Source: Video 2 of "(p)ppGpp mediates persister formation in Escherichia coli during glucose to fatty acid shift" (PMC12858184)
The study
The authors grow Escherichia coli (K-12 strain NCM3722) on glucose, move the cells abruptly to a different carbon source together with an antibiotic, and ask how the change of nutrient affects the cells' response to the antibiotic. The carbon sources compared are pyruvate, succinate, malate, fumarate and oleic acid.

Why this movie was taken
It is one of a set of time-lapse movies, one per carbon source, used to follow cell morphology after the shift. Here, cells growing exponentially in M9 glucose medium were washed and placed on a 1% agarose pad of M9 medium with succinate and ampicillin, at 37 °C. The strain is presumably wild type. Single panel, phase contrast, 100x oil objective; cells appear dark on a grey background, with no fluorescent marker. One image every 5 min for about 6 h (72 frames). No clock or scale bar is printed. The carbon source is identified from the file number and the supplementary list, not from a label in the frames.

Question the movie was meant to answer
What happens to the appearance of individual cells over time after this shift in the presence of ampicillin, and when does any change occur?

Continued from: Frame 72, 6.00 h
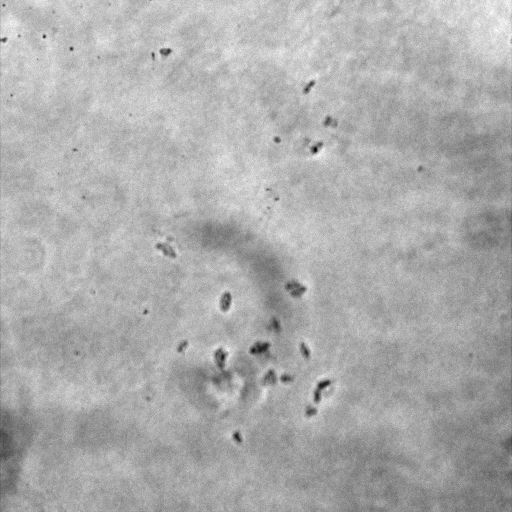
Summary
*E. coli* must keep cutting and extending its peptidoglycan wall to grow. Ampicillin blocks the crosslinking enzymes, so growth turns into wall damage, while moving from glucose to succinate slows growth until gluconeogenesis supplies precursors. All 21 cells stayed intact and undivided through 1.27 h. They nearly stopped for only about 20-30 minutes (about 3% longer by 0.34 h), then elongated slowly, so that by 1.27 h measured rods were about 23% longer. Length doubling took roughly three to four hours, far slower than adapted growth, but every measured rod took part. The first cells failed at about 1.8 h. By 3.04 h eight dark rods remained, generally 30-55% longer than at 1.27 h, and several were also clearly wider. Many cells contracted by 10-20% while still dark, before losing their contents; some then leaked to rod-shaped ghosts, while others pushed protoplasm through wall breaches. The last intact rod outline failed around 4.5 h and the last dense body burst by 5.32 h. Nothing had regrown by 6.00 h.

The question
The movie clearly answers what happens to these cells and when. Dark, smooth rods elongate slowly without visible division (0.00 and 1.27 h). Contraction, bulging, lobing or fading then begins at about 1.8 h and spreads cell by cell, with about half of the cells failed by 2.6 h, eight dark rods left at 3.04 h, one strongly dense, lobed body at 4.90 h and only remnants at 6.00 h. In the sister movies, most pyruvate and malate cells lose their rod shape within about an hour and most fumarate cells within about 1.3 h, while many oleic-acid cells still show rod outlines at 24 h. Killing on succinate is therefore delayed relative to the three faster cases. The movie answers only partly why. Slow growth before lysis fits delayed, growth-dependent killing, but none of these movies is drug-free, there is no glucose-plus-ampicillin control, and the dose is unknown. Loss of contents strongly suggests death, but 21 cells cannot exclude rare persisters.

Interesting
1. Cells grow long and wide without dividing. Four rods reached 2.0-2.4 times their starting length undivided, and they widened by about 25-50%, while some neighbours did not widen. Ampicillin may inhibit septal PBP3 and disturb sidewall synthesis through other penicillin-binding proteins, or the downshift may delay division. Confidence is high in the growth, moderate in the division block, since hidden septa are possible, and low in the cause. Test with FtsZ and membrane reporters, with and without drug, and with PBP2- or PBP3-specific inhibitors.

2. Wall failure and membrane failure are separable. Contraction often came first, and breached cells held contents for about 15 minutes in the bent rod, about 45-65 minutes in the last two cells, and some 80 minutes, partly paled, in the upper isolated rod. Elsewhere, bulges in rich medium last about 3 minutes (PMC8372035). Breach size, turgor or outer-membrane strength could set this delay. I am confident in the variation, but not its cause. Test with periplasmic and cytoplasmic fluorescent proteins, osmotic support and outer-membrane mutants.

3. No dormant class is visible. Another study found that only about 2% of cells resumed growth after a glucose-to-succinate shift, and that most non-growing cells after a similar shift to fumarate survived ampicillin (PMC4299493). Here every measured rod grew and every cell failed, yet touching cells failed separately and the two longest about 1.7 h apart. Variable wall damage or repair may set survival time. Confidence is moderate for uniform growth and low for the cause, with 21 cells. Test by tracking lineages with a gluconeogenic promoter reporter and single-cell growth rates.

